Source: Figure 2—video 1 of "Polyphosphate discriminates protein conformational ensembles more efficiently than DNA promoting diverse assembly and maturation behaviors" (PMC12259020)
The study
The authors mix the purified DNA-binding domain of the E. coli protein CytR, which is intrinsically disordered and positively charged, with one of two negatively charged polymers, polyphosphate (45 phosphate units) or DNA. They compare the wild type with mutants that are more or less folded, and ask what kind of assemblies form and how these change with time.

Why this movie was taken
It belongs to the first description of wild-type CytR with polyphosphate, in vitro, with no cells. Red is NHS-rhodamine attached to CytR (about 10% of the protein is labelled); polyphosphate is not labelled. The sample was loaded into a glass flow chamber immediately after polyphosphate was added, and the text refers to the earliest times. Fluorescence imaging used a 100× oil objective at room temperature; concentrations were probably 90 µM protein and 22 µM polyphosphate, in pH 7 phosphate buffer. Single panel. Yellow and white arrowheads mark places of interest but are not explained. Frame interval and scale are not given.

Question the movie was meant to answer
How do the labelled assemblies behave over time, alone and when near one another, and what does this suggest about their material state?

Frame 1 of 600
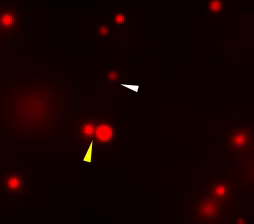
CytR's DNA-binding domain, a disordered and positively charged chain, has already condensed with polyphosphate into separate protein-rich bodies. Each polyphosphate carries dozens of negative charges, so one chain can bridge several CytR molecules, and a flexible CytR can bind several chains in turn. In other systems such multivalent attraction, helped by release of small counterions, splits a mixture into a dense and a dilute phase (complex coacervation). The rhodamine reports only CytR; polyphosphate is presumably inside the bodies but unseen.

In this frame CytR is concentrated in scattered spots while the solution between them is nearly dark, so labelled protein is strongly enriched in the assemblies. The largest body is round, as surface tension would make a liquid, but the small ones lie near the resolution limit, where anything compact looks round. Broad, faint glows are probably assemblies floating out of focus, which suggests that some are still suspended.

The movie can test material state through encounters. Liquid droplets should merge and relax into one larger sphere, whereas gels or solids should stick and keep their outlines. The unequal pair at the yellow arrowhead is nearly touching but still distinct, and a small, dim body lies beside the white one. A single frame cannot show whether either will fuse.

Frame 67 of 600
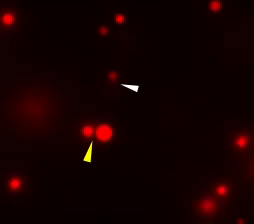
The CytR-polyphosphate bodies now separate into two groups by motion. The large body, the dim one at the white arrowhead and several other compact ones hold their positions, probably because they have settled and adhered to the glass. Others, including the smaller member of the yellow-arrowhead pair, shift slightly and in different directions. Flow or stage drift would carry them together, so thermal (Brownian) motion is the likelier cause. Many of the moving bodies have softer halos, consistent with their lying a little above the adhered ones.

The smaller member of the yellow pair moves while its large neighbour stays still, and a dark gap remains between them. The two are therefore not rigidly joined, and may lie at different heights without touching. Their failure to fuse so far says little about whether they are liquid or solid, because contact has not been shown. No body clearly grows or shrinks, so any exchange of CytR with the solution produces no visible net change over this interval.

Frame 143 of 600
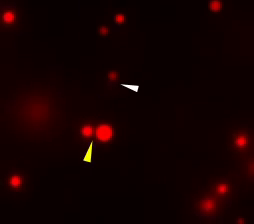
The CytR-polyphosphate bodies remain separate, and no fusion occurs. At the yellow arrowhead, the smaller body moves away from its large, stationary neighbour and then comes about halfway back. This back-and-forth looks like thermal jostling rather than a steady pull together, and it strengthens the view that the two are not rigidly joined. Its short excursions could reflect drag near the glass or a loose tether, but the unknown frame interval prevents a choice. Without clear contact, the pair still does not test whether the bodies are liquid.

The adhered bodies, including the dim one at the white arrowhead, stay fixed. Several mobile ones creep a little in roughly the same direction, so a weak flow may add to the Brownian motion favoured earlier, although the out-of-focus body moves differently. The large body does not visibly grow at its neighbour's expense, so any ripening through dissolved CytR is too slow to see here.

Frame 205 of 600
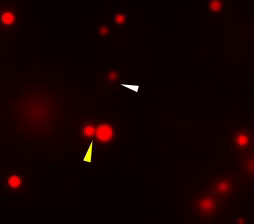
The two CytR-polyphosphate bodies along the far left stop moving. After jittering since the start, both come to rest around frames 165-185 and then become crisper, brighter and slightly wider. Diffusion down to the glass followed by sticking would give this order of events, so adhesion is still recruiting suspended bodies. Bringing a mobile body into focus would not by itself stop its jitter.

At the yellow arrowhead, the smaller body drifts toward its stationary neighbour and stays close over the last part of the interval, so the dark gap narrows but does not close. The pair is only about as close as at the start of the movie. A diffusing particle can produce such a run by chance, so it does not establish attraction. Both bodies keep round outlines with no neck between them, their blurred edges overlap and contact remains unproven.

The other mobile bodies shift in differing directions, which favours Brownian motion over the weak shared flow suggested earlier. The smaller member of the lower-right pair softens while its partner changes little, which fits independent movement in depth. The adhered bodies keep their places.

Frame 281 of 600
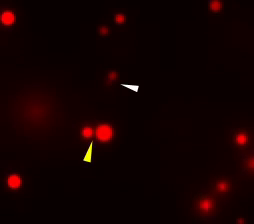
The smaller CytR-polyphosphate body at the yellow arrowhead stays close to its neighbour for the first half of the interval, then backs away and reopens the dark gap. The earlier approach was therefore reversible. Even if the two touched, they neither stuck nor began to merge, so Brownian motion with no detectable capture explains the pair best. A liquid droplet can also fail to fuse if it passes at a different height or if a thin water film or surface charge keeps it apart, so this encounter does not show that the bodies are solid.

At the white arrowhead, the adhered dim body gains a fainter companion along its lower-left edge, which emerges over the second half from a very faint haze already present on that side. A small body drifting into focus from solution is likelier than budding, because the haze comes first and the original spot keeps its position and brightness. Whether they touch is unclear, but this pair may offer a better fusion test.

The two far-left bodies stay immobile and keep widening by about a tenth. They may be coming fully into focus, spreading on the glass or taking up CytR; the bodies that were fixed from the start do not widen in the same way. The larger body of the lower-right pair sharpens, probably by moving into focus.

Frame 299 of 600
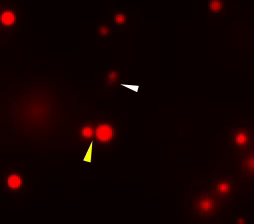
The CytR-polyphosphate bodies change little over this short interval, and none fuse. At the white arrowhead, the faint companion stays beside the adhered dim body but swings from its lower-left edge toward a position more nearly beneath it, while the dim body holds its place. The companion is therefore probably not rigidly bonded to its neighbour: it may be diffusing close by, perhaps at another height, or sliding around a loose contact. The two still appear as separate spots, but they are too small and blurred to show whether a neck is forming.

The yellow-arrowhead pair keeps its reopened gap, so the earlier close approach has not led to capture. At the lower right, the smaller body becomes crisper while its larger partner dims, with no change in their spacing; the two are probably moving in depth independently rather than exchanging CytR. Material state therefore remains untested, because no pair has yet made clear contact.

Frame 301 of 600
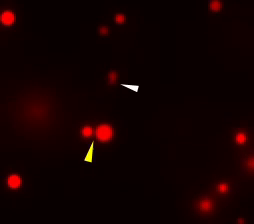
The faint companion at the white arrowhead now lies almost directly beneath the adhered CytR-polyphosphate body, and the two blurred spots read as one elongated, dim body. This continues the swing toward that side. It appears as a sudden step, but the whole image refreshes and the yellow arrowhead is redrawn at the same moment, after several frames in which this dim spot barely updated, so its speed cannot be judged.

This could be first contact, with a neck starting to form between two liquid droplets, or simply two separate bodies overlapping in projection at different heights. One view near the resolution limit cannot decide. If they are liquid and have touched, surface tension should round the elongated shape into one sphere; a gel or solid pair should stay elongated, while a pair that only overlaps should be able to separate again.

The yellow-arrowhead pair keeps its gap, its smaller member shifting no more than its usual jitter, and the other bodies are essentially unchanged.

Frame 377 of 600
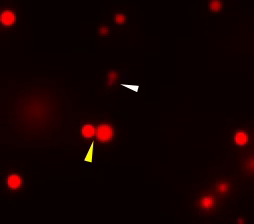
Two more mobile CytR-polyphosphate bodies come to rest. The isolated body near the right edge stops jittering at about frame 305 and the smaller body at the yellow arrowhead at about frame 335. Each then looks brighter and crisper and widens by about a third. As with the far-left bodies earlier, diffusion to the glass and sticking explains the arrest best. The later widening may be entry into focus, spreading on the glass or recruitment of CytR; the signal is at the display's maximum, so these cannot be separated. Bodies fixed from the start do not enlarge and the large neighbour does not shrink, so neither general growth nor ripening between the pair is evident.

The yellow gap narrows because the smaller body widens, not because the centres approach. Both bodies are now held beside each other near the glass, so the pair becomes a better fusion test, although adhesion could itself stop them from pulling together.

At the white arrowhead, the companion stays faint beneath its adhered neighbour for most of the interval, then swings back to the lower-left, and two lobes remain visible. The elongated shape at the last note was therefore probably overlap or loose contact rather than coalescence.

In the lower-right pair, the larger member sharpens as the smaller dims, again fitting independent movement in depth.

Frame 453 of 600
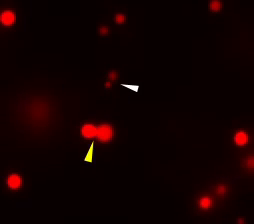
The two CytR-polyphosphate bodies at the yellow arrowhead become joined by a bright bridge, which is probably a real neck. The gap fills progressively and a continuous bridge is present by about frame 400; it then brightens and widens by about a third, although the smaller body has almost stopped enlarging and the centres keep their spacing. By the end the bridge is brighter than the blurred edges of two symmetrical bodies would give, unlike in the earlier close approach, when the gap stayed dimmer than that sum. Overlap at different heights is therefore less likely, though the saturated signal leaves it possible.

If this is a neck, protein-rich material is beginning to join, and surface tension is acting slowly against a viscous or gel-like interior. Both bodies are also held in place, so adhesion to the glass may keep even a liquid pair from rounding. The unknown frame interval prevents a choice.

At the white arrowhead the opposite happens: the companion moves away to the lower-left and sharpens into a compact spot, with a dim gap reopening. That separation supports overlap or weak, reversible contact, not coalescence. The lower-right pair keeps drifting independently, its smaller member dimming, probably as it leaves focus.

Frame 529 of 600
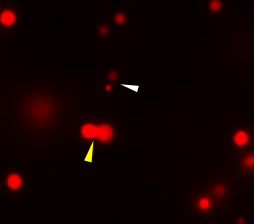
The CytR-polyphosphate pair at the yellow arrowhead stays joined in outline, and its neck thickens slightly, but it does not round up: both lobes persist and the centres nearly keep their spacing. Fast fusion of a low-viscosity liquid therefore looks unlikely unless adhesion to the glass is holding the two apart. Slow relaxation of a viscous or gel-like material fits as well.

One lobe stays crisp, while the originally larger lobe softens and dims, most clearly on its far side. The bodies that were fixed from the start also fade by several per cent, so a general cause, such as slow loss of focus or bleaching, may contribute. The larger lobe may also be losing focus more strongly, or CytR may be redistributing through the neck. A bright ridge does reach from the crisp lobe toward the larger one, but the crisp lobe itself does not clearly widen, so transfer is not shown.

At the white arrowhead, the companion first fades, then moves farther from the adhered dim body and sharpens again, widening the gap. This strengthens the case that their earlier closeness was reversible. The diffuse suspended body and the soft one at the right edge both brighten as they drift, consistent with diffusion toward focus.

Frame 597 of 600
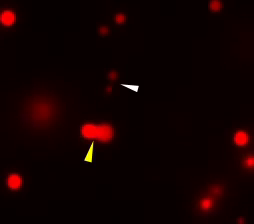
The CytR-polyphosphate bodies reach the end of the movie without one completed fusion. At the yellow arrowhead the neck keeps filling out, so that its width comes close to that of the smaller lobe, while the overall length stays the same. The pair has therefore changed from two touching circles toward a short rod with a shallow waist, rather than toward a sphere. Slow coalescence of a viscous or gel-like material would do this, especially if both bodies are stuck to the glass. In simulations of other condensates, bonds that exchange slowly can arrest merging (PMC11788481).

The originally larger lobe dims further while the isolated adhered bodies now hold nearly steady, so general bleaching is not the main cause here. It may be losing focus, or CytR may be moving out of it, and residual overlap at different heights cannot be excluded.

At the white arrowhead the companion fades over the second half while its adhered neighbour stays constant, so diffusion out of focus is likelier than loss of CytR. The lower-right pair draws closer but remains two spots, and the body at the right edge sharpens as it nears focus.

Round outlines and an incomplete fusion do not prove that the bodies are liquid; photobleaching recovery or imaging in depth would test this directly.

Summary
CytR's flexible, positively charged DNA-binding domain and polyphosphate probably crosslink through many weak charge contacts. By frame 1 this has already gathered labelled CytR into compact bodies in a nearly dark solution; nucleation is not seen. Some bodies are fixed from the start, probably on the glass, while others jostle independently by Brownian motion. Four of the mobile ones then come to rest: the two at the far left at about frames 165-185, the one near the right edge at about 305 and the smaller yellow-arrowhead body at about 335. Each becomes crisper and wider, as expected if suspended bodies settle and stick.

At the yellow arrowhead, the smaller body approaches its stationary neighbour by frame 205 and backs away by frame 299. After it comes to rest and widens, a bright bridge joins the pair by about frame 400. The bridge thickens to frame 597 without the pair shortening, while the originally larger body softens and dims. At the white arrowhead, a faint companion appears between frames 205 and 281, overlaps its neighbour near frame 301 and separates by frame 453, then moves farther away and fades. No pair completes fusion into one sphere.

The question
The movie answers the question partly. Alone, the bodies stay compact and mostly round, with no clear general growth or dissolution; several widen in appearance only after coming to rest. Near one another, they can approach and separate (yellow pair, frames 205 to 299; white pair, frames 301 to 453), so close approach does not always lead to capture. The best fusion candidate is the yellow pair. Its bridge becomes brighter than the overlapping edges of two symmetrical bodies should give, and its waist fills from a narrow neck at frame 400 to a shallow one at frame 597. I therefore favour slow, incomplete coalescence, with moderate confidence; the saturated signal leaves overlap at different heights possible. Slow merging suggests a viscous or gel-like interior, but adhesion to the glass could also stop a liquid pair from rounding. Without frame interval or scale, the movie does not give a viscosity or establish whether the bodies are liquid, gel or solid.

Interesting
1. The larger member of the yellow pair softens and dims after bridging, with little sideways movement, although it had seemed adhered. Bodies fixed from the start also fade by about a fifth to a third over the movie, so slow defocus or bleaching contributes, but in the last interval the larger lobe dims while they hold steady. It may be losing focus or losing CytR through the neck; confidence in either is low. Confocal stacks with unsaturated, integrated intensity would decide, as would two protein colours mixed after assembly.

2. The four bodies that come to rest keep their apparent width while mobile and widen by about 40% afterwards, whereas the bodies fixed from the start do not. Settling into focus or spreading on the glass is likely, with moderate confidence; selective growth from dissolved CytR is possible. Volume measurements over time, and a passivated glass surface, would test it.

3. The white pair separates after apparent overlap. The bodies may never have touched, or surface charge or a water film may resist merging; confidence in a real barrier is low. Optical tweezers could force contact away from the glass while salt and the protein-to-polyphosphate ratio are varied, with zeta potential measured alongside.

